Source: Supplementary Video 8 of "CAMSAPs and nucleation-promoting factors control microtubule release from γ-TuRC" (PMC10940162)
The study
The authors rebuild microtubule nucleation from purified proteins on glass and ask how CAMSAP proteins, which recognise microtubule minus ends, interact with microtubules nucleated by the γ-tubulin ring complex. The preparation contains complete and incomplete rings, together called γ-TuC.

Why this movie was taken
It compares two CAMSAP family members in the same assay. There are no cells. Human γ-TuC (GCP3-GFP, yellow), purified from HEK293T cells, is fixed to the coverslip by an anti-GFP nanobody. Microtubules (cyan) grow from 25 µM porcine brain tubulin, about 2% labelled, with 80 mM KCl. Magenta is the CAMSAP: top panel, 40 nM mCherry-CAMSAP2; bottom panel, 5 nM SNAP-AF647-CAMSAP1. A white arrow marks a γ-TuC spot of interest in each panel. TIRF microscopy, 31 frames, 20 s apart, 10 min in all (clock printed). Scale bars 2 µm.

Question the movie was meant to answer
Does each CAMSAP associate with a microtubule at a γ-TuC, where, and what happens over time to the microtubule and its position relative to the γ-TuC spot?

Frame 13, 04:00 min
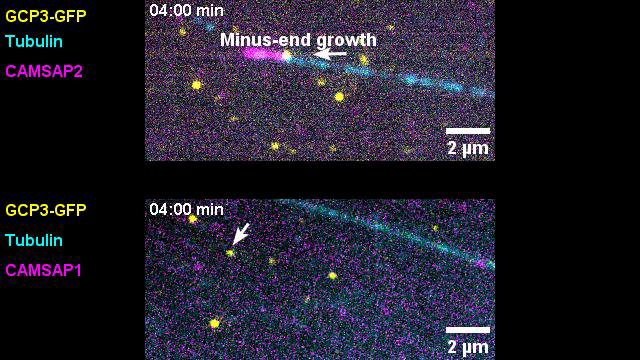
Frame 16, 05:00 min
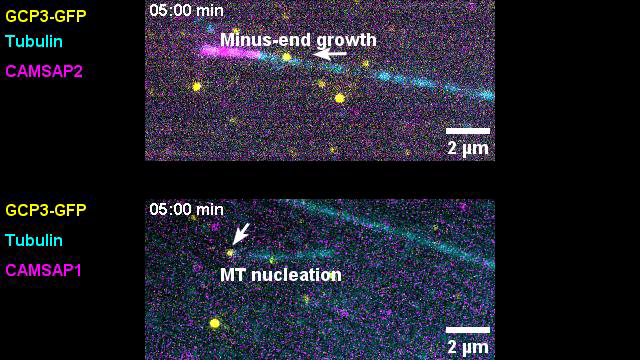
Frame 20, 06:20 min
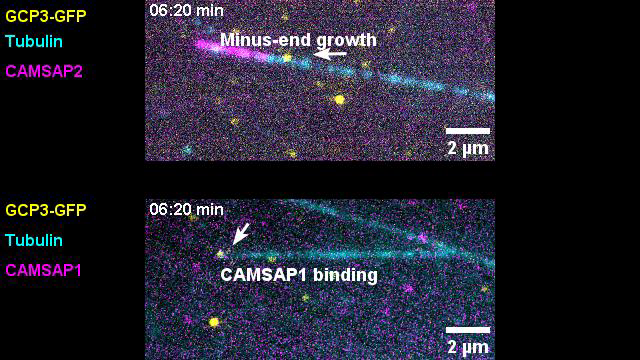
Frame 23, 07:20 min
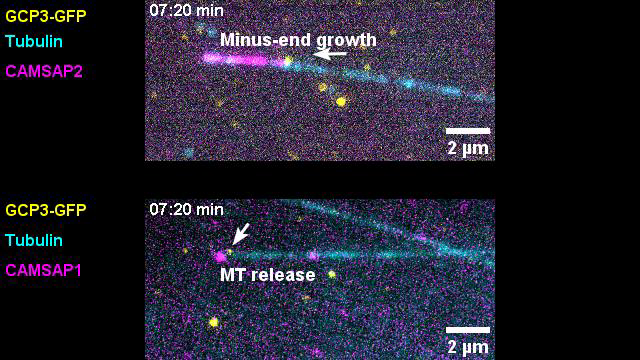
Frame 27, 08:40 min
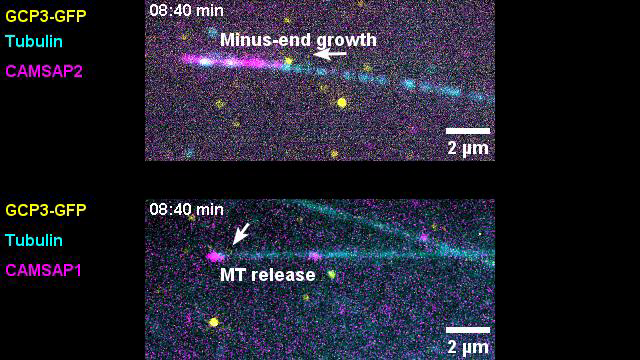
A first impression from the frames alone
Γ-TuC appears to be dragged about 0.4 µm with its minus end, then returns when CAMSAP1 and GCP3-GFP separate. Seen: at 06:00–07:00 the GCP3-GFP signal sits about 0.4–0.5 µm from its earlier site, on the side away from the plus end, overlapping an intermittent CAMSAP1 signal. Other rings hold still. At 07:20 GCP3-GFP is near its original site, while a bright CAMSAP1 spot stays at the displaced minus end. Inference: the cap was under load before it failed, so release could be strain-assisted, with CAMSAP1 weakening or only marking the end. A 0.4 µm excursion is much larger than a ring (tens of nm) on a nanobody, so a simple tether should not stretch that far. The prep contains incomplete rings, so the moving particle could instead be a GCP3-containing fragment carried off with the minus end, while other GCP3-GFP stayed behind or rebound.

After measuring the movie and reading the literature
Nucleator signal slid along with its microtubule
In the single CAMSAP1 release event shown (1 of 1), the whole microtubule slid backwards by about 0.45 µm with GFP-marked nucleator on its end, and that GFP was lost from the end about a minute later, with no sign at 20 s sampling that the end had been under tension.

What cannot be tested comes first. This is one CAMSAP1 release event, sampled every 20 s, in a saturated merged movie. Raw two-spot fitting and subunit counting are not possible, and no second CAMSAP1 release was available. The movement is seen; its mechanism is not.

The movement is real. The marked GCP3-GFP spot sits at x≈229.8 px through frame 18, at 222.5 in frame 19, near 220 in frames 20-22 and at 229.4 in frame 23, about 0.45 µm away and back, while a reference ring stays put. Displaced GFP is about 154 at frames 20-21 against an empty-place spread of 5-6, when CAMSAP1 is weak, so it is not colour bleed.

The tubulin speckles show what moved. The pattern on the microtubule shifted 8-10 px backwards between frames 18 and 20 and stayed there (single-frame r = 0.73 against a matched null of 0.56). It slid as a rod instead of growing. The control microtubule did not follow, though its correlation is weak. GFP lay on the sliding end; that it was a working cap is inference.

The load idea is weakened. When GFP reappeared at home the microtubule moved 0-1 px. Friction or slow sampling could hide recoil, so strain is unsupported, not excluded. Sliding itself is ordinary: microtubules in the CAMSAP2 panel and in Video 3 jump by similar or larger steps after release, but their rings stay home. In Video 9, without release, ring and lattice stay fixed. Clear carried GFP was seen in 0 of 5 other movies, three of them only viewed.

The 'return' is best read as a second particle, at about 50%. Later GFP lies within about 10 nm of the old site and flickers, as another fixed spot does, and the movie and the paper's 06:00 inset show two faint lobes during the move. Against it, home GFP at frames 20-22 is no brighter than the extremes on bare microtubule, and the exchange at frames 22-23 looks like one particle moving. A split ring and two neighbouring complexes cannot be told apart.

Fig. 4b shows this event but not the stills with GFP fully displaced, and the passages read explain release by elongation or conformational change. With about 2% release in 46 γ-TuCs (Fig. 4e), this is probably the only CAMSAP1 release counted; that is my inference. The finding qualifies one example. It does not change the paper's conclusion that CAMSAP1 rarely releases microtubules, and says nothing about CAMSAP2 or CAMSAP3.

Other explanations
(a) One particle dragged on a stretchy tether and snapping back (first reader's lead idea): about 20%. For: exact return, coincident amplitude exchange at f22-23. Against: needs a 450 nm stretch of a PEG-biotin-NeutrAvidin-nanobody link; no recoil measured (0-1 px). Friction, other surface contacts or 20 s sampling could hide recoil, so this is weakened, not excluded.
(b) Carried particle bleached or dissociated and a new γ-TuC landed at home: about 10%. Against: position match of about 10 nm.
(c) An unrelated GFP particle landed on the displaced end while home GFP blinked: about 10%. For: home GFP does blink later. Against: home GFP fell from 208 to 46 in the same frame in which the lattice moved and GFP appeared on its end.
(d) Minus-end growth explains the offset: <3%; the lattice itself moved.
(e) Drift or colour bleed: <3%.
Cause of the slide (separate question, untested): thermal axial sliding is simplest, since the CAMSAP2 panel (-9 to -10 px steps, -42 px cumulative, then back) and Video 3 (-19 px) show the same jumps, but there after release with the ring left behind. A plus-end push from the crossing microtubule, about 10%: at f19 the tip was at x≈433 and the crossing extrapolates to about 467; contact with something unseen is not excluded.

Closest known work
Nearest opened: PMC10940162 (source): same event, read as CAMSAP1 binding followed by release; also reports γ-TuC leaving minus end and glass in a chTOG condition. Left as new: in this one event the microtubule slid with GFP on its end before GFP was lost.
PMC7280788 (opened passages): surface-held human γTuRCs stably cap minus ends, no detachment in 20 min; microtubules nucleated in solution diffuse along the surface. Differs: no capped end leaving the surface in the passages read.
PMC9930161 (opened passages; abstract): dissociation scored as release or minus-end growth; ring stays on a nucleated microtubule for tens of minutes. Differs: no moving cap in the passages read.
PMC8789826 (abstract only): modular assembly from a GCP6-stabilised core and GCP2-GCP3 units; background only.
Five searches of titles and abstracts found no paper describing this; that is a limited search.

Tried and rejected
Checks used wrong coordinates and landed on overlay text; discarded. Text-covered r2 fits at f15-22 are not used. Plus-end positions at f20-22 in a check are contaminated by the crossing microtubule. Plus-end collision tested and not supported as the start of the slide. Video 9 CAMSAP1 fit in a check used wrong coordinates; redone in a check.
Against or weakening my reading: home GFP at f20-22 not separable from bare-microtubule maxima; GFP exchange at f22-23 coincides; control-microtubule correlations weak (0.27-0.58); null not matched to the 90 px window; f17-18 lattice against f16 only r = 0.54, so pre-slide stability rests on f17-18 (r = 0.59 between them on the longer window); Video 3 has a ghost in unmixed GFP at the displaced end, which I read as CAMSAP3 colour, but which blocks a clean negative. Subunit partition by intensity not possible.

